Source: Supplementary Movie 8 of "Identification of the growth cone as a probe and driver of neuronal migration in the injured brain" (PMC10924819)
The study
The authors examine the tip of the leading process of migrating neurons in mice, and test how extracellular matrix molecules and an implanted gelatin-fibre fabric (GF) affect these neurons in injured neonatal cortex.

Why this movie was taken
To follow neurons live around GF in brain slices. Dcx-EGFP mice were cryoinjured in the cortex at P2, given GF at P5, and sliced at about P7-8. Green is EGFP in Dcx-expressing (new, migrating) neurons. "Sdc2 GF" means the fabric was loaded with syndecan-2, a heparan sulfate proteoglycan; unloaded GF was the control in the study. Fibres were labelled with a far-red dye, but no separate colour for it is evident in the two frames seen. The file holds more than one clip: the first has a wide view with a boxed region magnified at right; the last is a single view. The shaded area and arrowhead in the first are not explained in the frames. Confocal z-stacks were merged, one every 3-8 min. The printed clock (apparently h:min:s) probably restarts with each clip. Scale bars 10 µm.

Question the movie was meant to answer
How do the neurons and their leading processes behave near the gelatin fibres, and do their cell bodies move?

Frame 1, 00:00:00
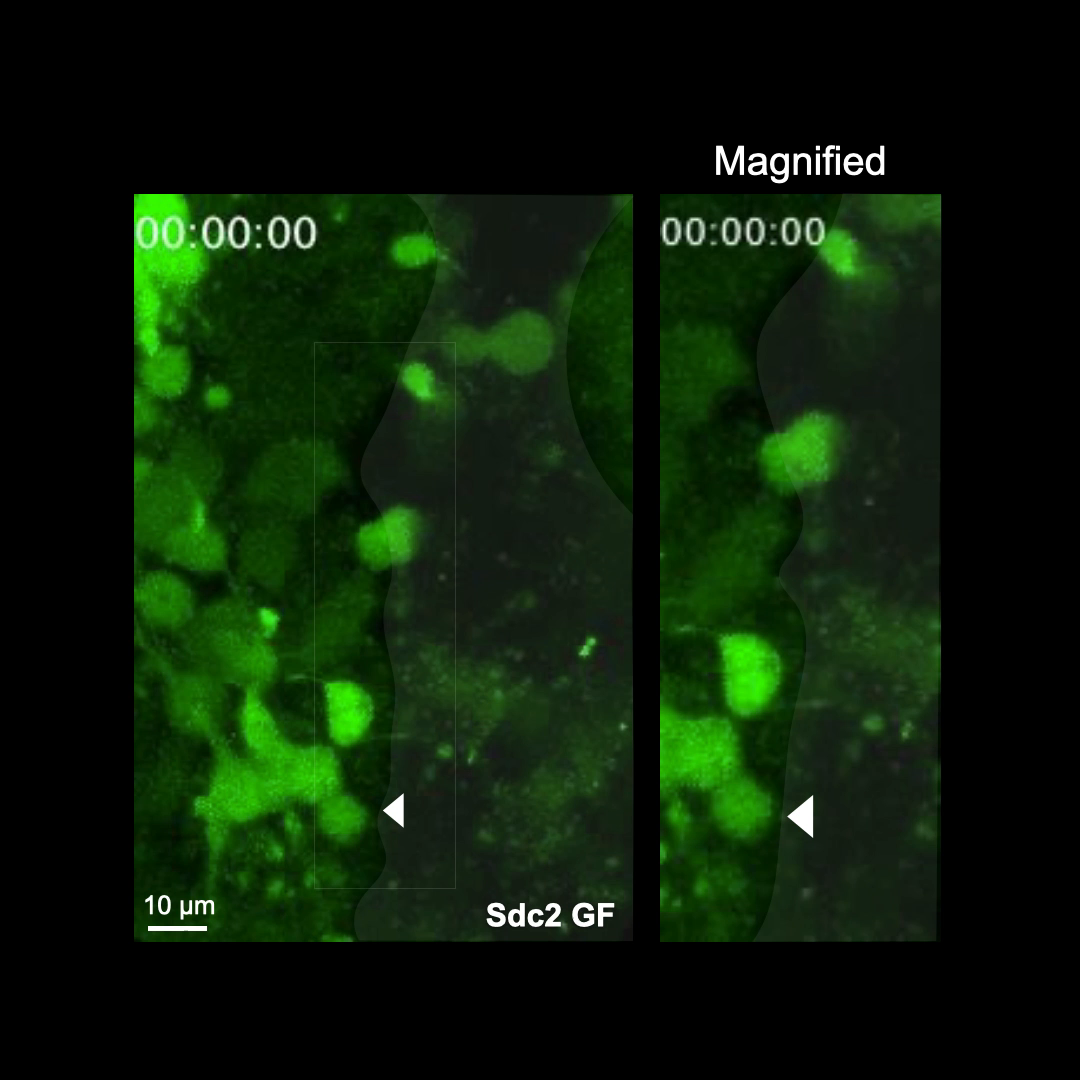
These are young neurons in injured neonatal cortex, meeting an implanted gelatin scaffold. EGFP reports Dcx promoter activity, so it marks immature neurons, whose Dcx protein binds and stabilises microtubules. In other work, neurons born in the ventricular-subventricular zone move in steps: a leading process with a growth-cone-like tip samples the matrix and grips it, then microtubules and actomyosin bring the nucleus and soma forward. Injured tissue accumulates chondroitin sulfate proteoglycans, which can stall such tips. In axons, heparan sulfate acting on the shared receptor PTPσ can favour growth instead. Syndecan-2 on the fibres may supply that permissive signal here, and the movie asks whether processes engage the fibres and whether somata follow.

At the start, many Dcx-EGFP neurons crowd one side of the shaded zone, which probably outlines a fibre, while few somata lie within it. Several compact somata, roughly 7–11 µm across, sit along or across its edge, including the one marked by the arrowhead. That cell is rounded, with no clear leading process; only faint, thin strands run near its neighbour. It could be pausing between steps, stationary, or extending a process too thin or dim to resolve. A single time point cannot separate these, and overlap in the merged stack does not prove contact with the fibre.

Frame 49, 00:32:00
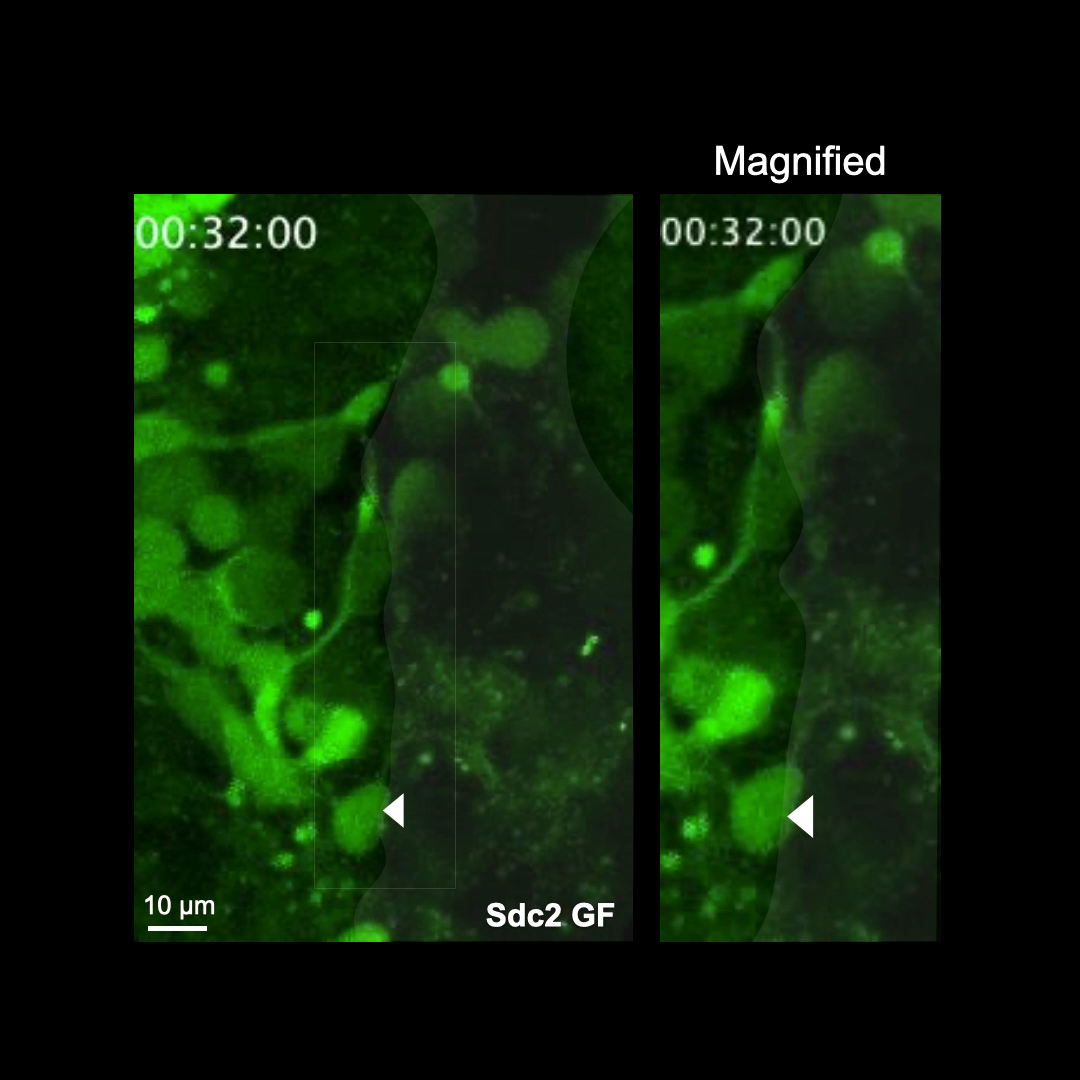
The neurons are now reaching the scaffold, mainly by extending processes. One cell in the cluster beside the fibre sends a thin process, about 19 µm long, straight to the fibre edge by 8 min, where it stalls until 16 min. By 24 min it instead bends and runs along the edge, its tip some 20 µm past the bend, and by 32 min it carries a bright swelling with a fine extension beyond. If this is one process in focus throughout, it advanced as a stall followed by a run of over 2 µm/min, possibly by sending out a side branch that replaced the first tip. Turning along the border suggests the tip reads the surface as a guide, probably through actin-driven protrusion and adhesion, with microtubules stabilising the shaft. A second process, about 40 µm long, also ends in a swelling at the fibre edge, though it may partly have come into focus.

Another thin strand, starting near the arrowhead cell's bright neighbour, arcs 15 µm or so over the shaded zone from 8 min, so some processes already reach across the border. The arrowhead soma shifts only about 3 µm toward the edge between 8 and 32 min, and its larger, brighter profile is probably a change in depth. Nearby somata move in different directions, so attraction is not uniform, and syndecan-2's role cannot be judged without unloaded fibre.

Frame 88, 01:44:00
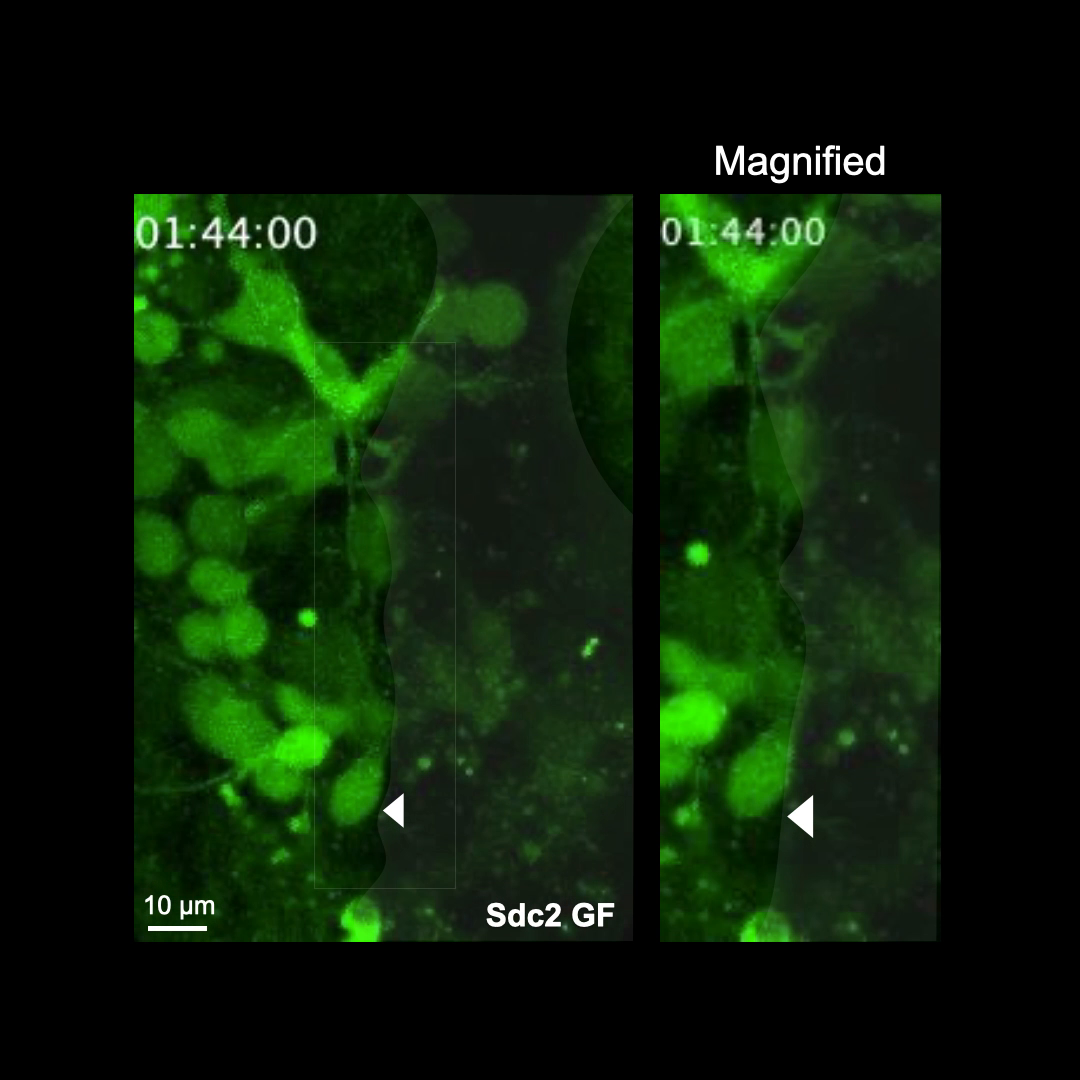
Cell contents now move along the fibre edge inside the process that was laid there, perhaps a soma squeezed thin. The process hugging that border first reaches the junction near the second swelling, by about 40 min; a spindle-shaped swelling then leaves the cluster and runs along it, covering roughly 18 µm between 56 and 64 min, while the rear narrows to a thread and is lost. The sequence fits nucleokinesis, with microtubule motors pulling and actomyosin squeezing from behind. However, the spindle is only 3–4 µm wide, about half the width of nearby somata, and EGFP does not show the nucleus, so it could also be a bolus of cytoplasm or a rear being reeled in.

By 64 min a thick arm joins the junction from the tissue. This arm broadens from its far end, and a soma-sized bulge enters it there by 96–104 min, so it probably belongs to a second neuron arriving, but the first cell turning away is possible. Fine, changing loops and strands over the shaded zone suggest tips exploring the fibre; the strand arcing over it near the arrowhead cell's neighbour lasts until about 72 min and is then lost.

The arrowhead soma stays put until about 88 min, then elongates and shifts a few micrometres along the edge, not into the zone.

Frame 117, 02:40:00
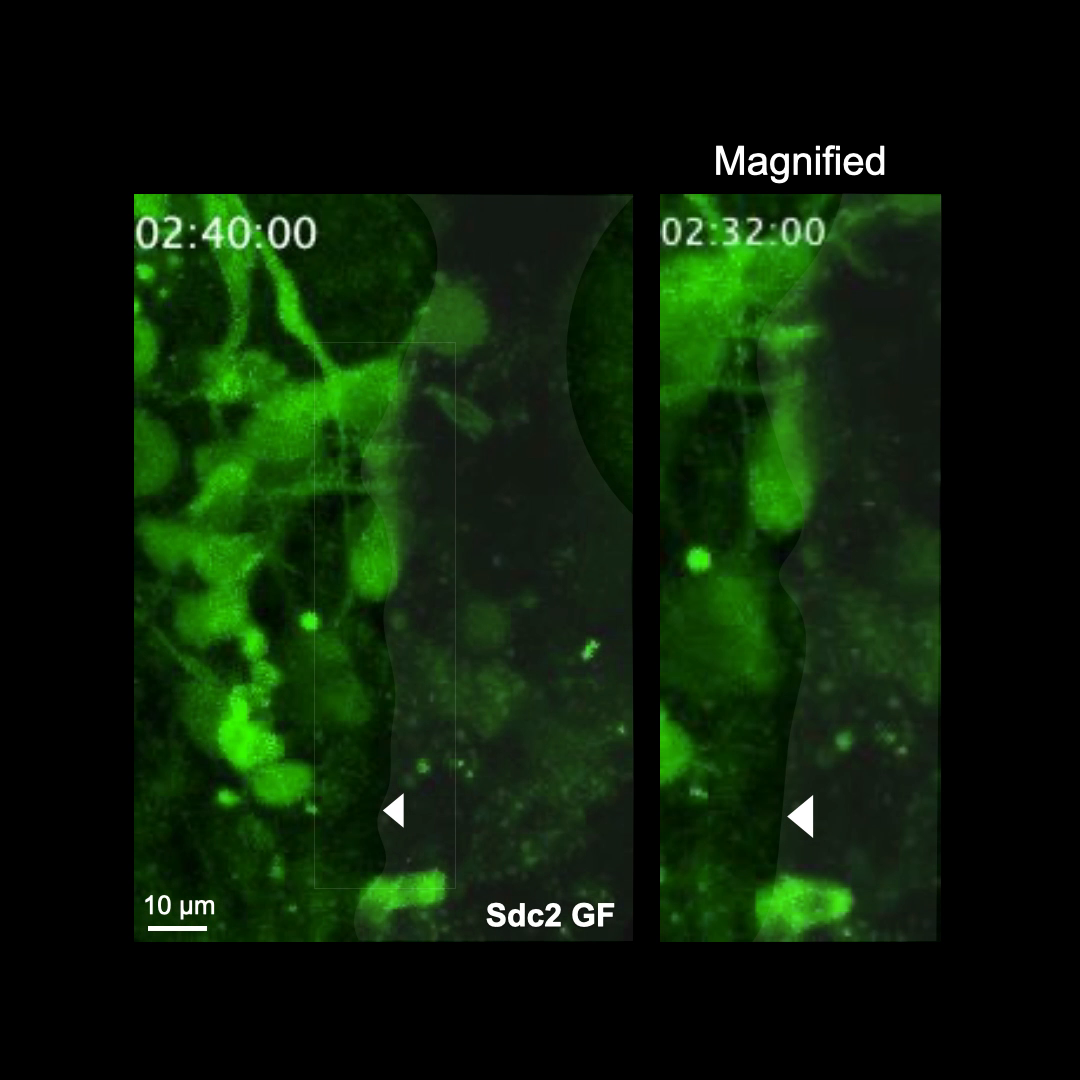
The arrowhead neuron now migrates along the fibre edge with its whole cell body, leaving the arrowhead behind as a marker of its starting point. It first stretches a tapered front along the border, then the soma follows as a spindle, covering roughly 40 µm between 1:44 and 2:16, a little over 1 µm/min. It then nearly stops, its rear rounded and its front still drawn out. This run and pause fit saltatory migration, in which a gripping leading process precedes actomyosin- and microtubule-driven somal advance. A dim soma already lay near its stopping place, so some of the final profile may be overlap.

The thick arm's cell also delivers its soma to the junction, about 20 µm, while the arm behind thins. This supports the arriving second neuron I proposed earlier.

Below, another bright cell lengthens across the edge into the shaded zone. Neurons therefore both follow and cross the border, though whether syndecan-2 drives this still needs unloaded fibre.

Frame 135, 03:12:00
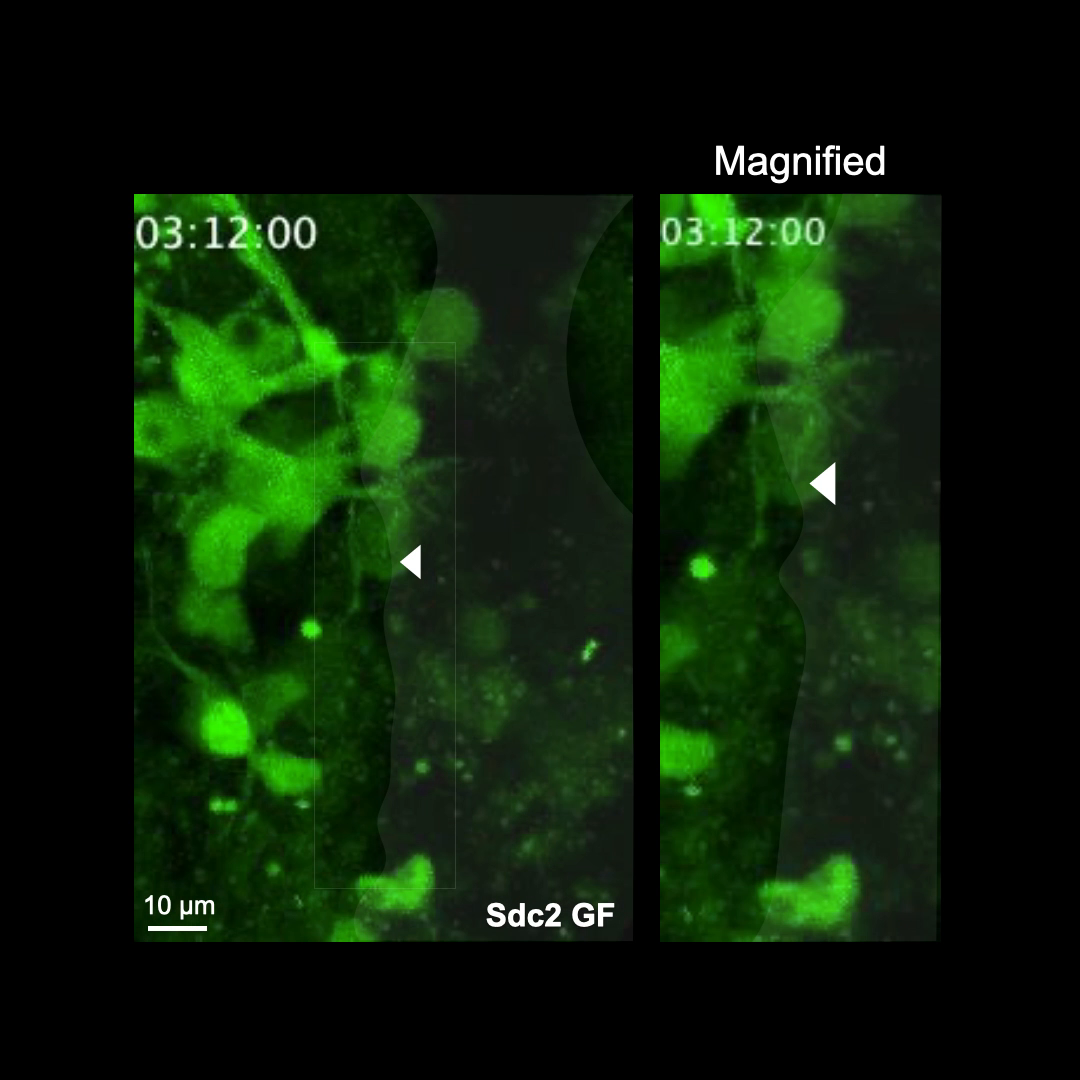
The arrowhead neuron appears to make a second somal jump after its pause. The marker is reset beside its body, which stays put until 2:56 with the front still drawn out along the edge. By 3:04 the bright body is gone from there, and a rounded soma with a short tapering tail lies roughly 20 µm ahead. The junction cell's soma is still visible right beside this newcomer, which favours a true jump over confusion between the two, although the field is crowded. If this is the same cell, it moved at over 2 µm/min, probably by actomyosin contraction behind the nucleus releasing after the front had gripped. The dim soma left beside the arrowhead confirms that overlap contributed to the earlier profile.

Over the shaded zone, a broad, flattened tip becomes a fan of fine branches by 2:48 and is then lost. At 3:04 another branched tip shows about 25 µm inside the zone, the deepest so far, with no shaft resolved back to a cell, and it is gone by 3:12, when a further fan spreads near the new soma. These brief, filopodia-like extensions suggest exploration of the fibre. The lower bright cell only bends and changes shape, so crossing the edge has not yet led to sustained advance.

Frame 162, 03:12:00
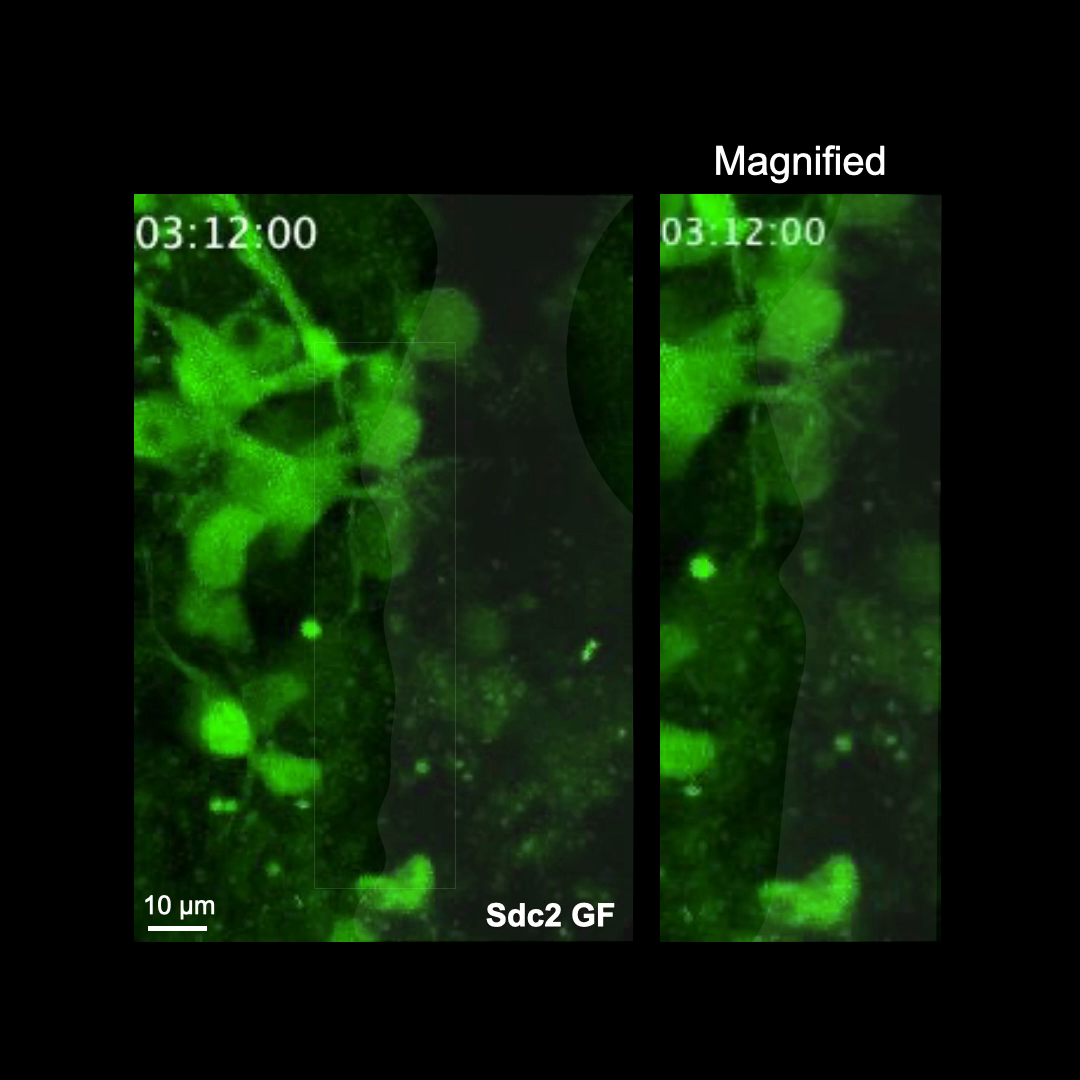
The neurons have not moved: the clock still reads 3:12 and every cell and process is unchanged, so this is the same moment held, with only the marker removed. It should not be counted as another pause in migration.

The held view does help with one question of ownership. The fan of fine branches reaches about 10 µm into the shaded zone and seems to continue from a thin strand that runs back to the large cell in the cluster, passing between the rounded soma and the dim soma beside it. The fan may therefore be that cluster neuron's exploring tip, rather than part of the neuron that just jumped, although strands and somata overlap in the merged stack. If so, one neuron would be probing the fibre with its body still in the tissue, while another has already carried its soma along the edge.

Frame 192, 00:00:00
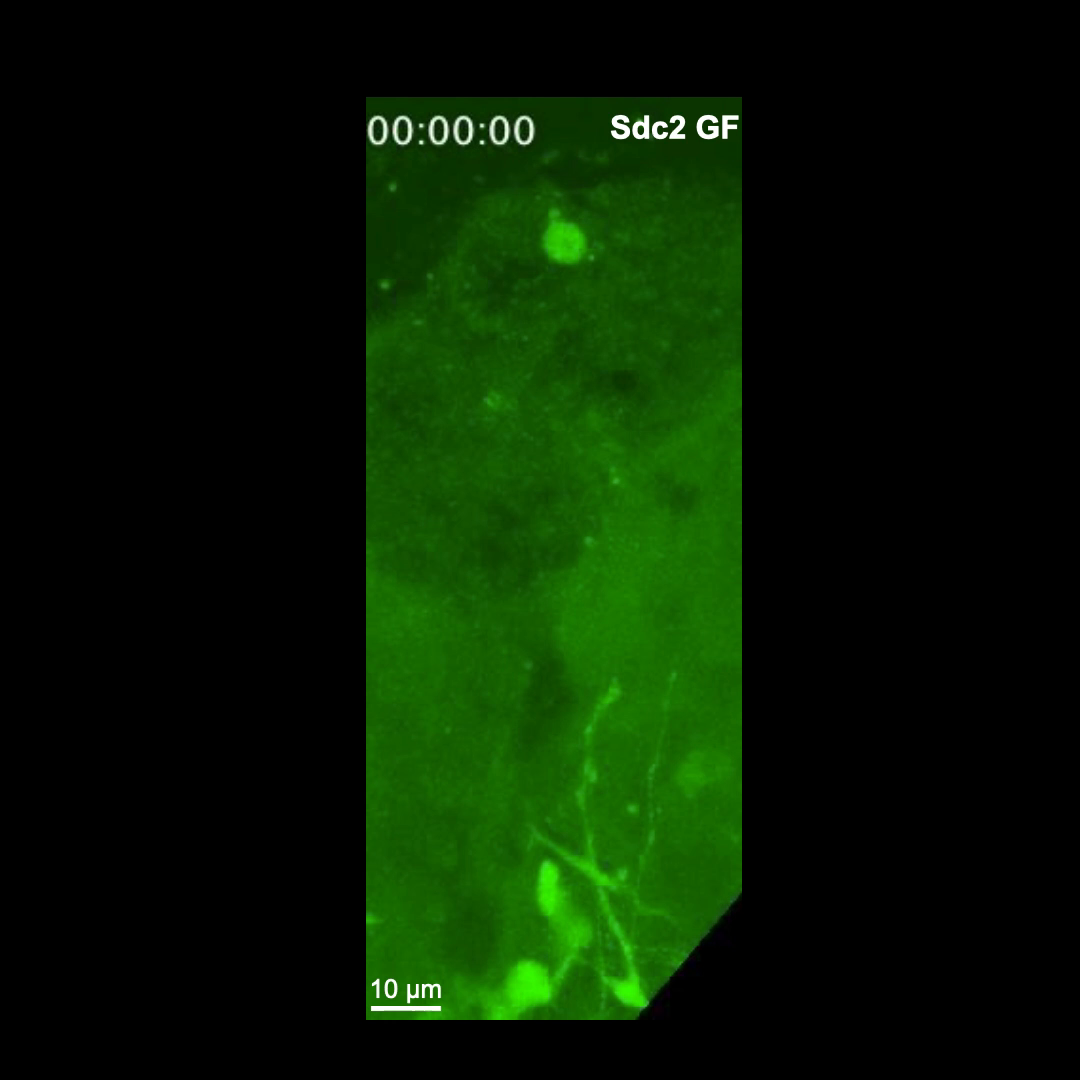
A new clip begins here with different cells, so nothing links these neurons to the ones followed up to 3:12. Here several neurons have already polarised, sending long processes into a region with few labelled cells while most of their somata remain clustered behind. The longest process appears to run about 45 µm from a soma at the edge of the imaged area, bending as it goes and ending in a slightly swollen tip, probably growth-cone-like. A thinner, beaded strand runs roughly parallel for over 30 µm, and a short, thicker process crosses the first, so ownership is uncertain where they overlap. The shared direction suggests a common guide or permissive path, but no fibre is outlined here. Elsewhere in this study fabric looks like a smooth zone dimmer than the textured tissue, so the dim zone beyond the far tissue border is a likelier candidate than the brighter smooth areas between.

Far ahead lies a single round soma, about 6 µm across, with only a small bud and no clear leading process. It could be paused, unhealthy, or seen end-on. Whether the somata follow their processes is still open.

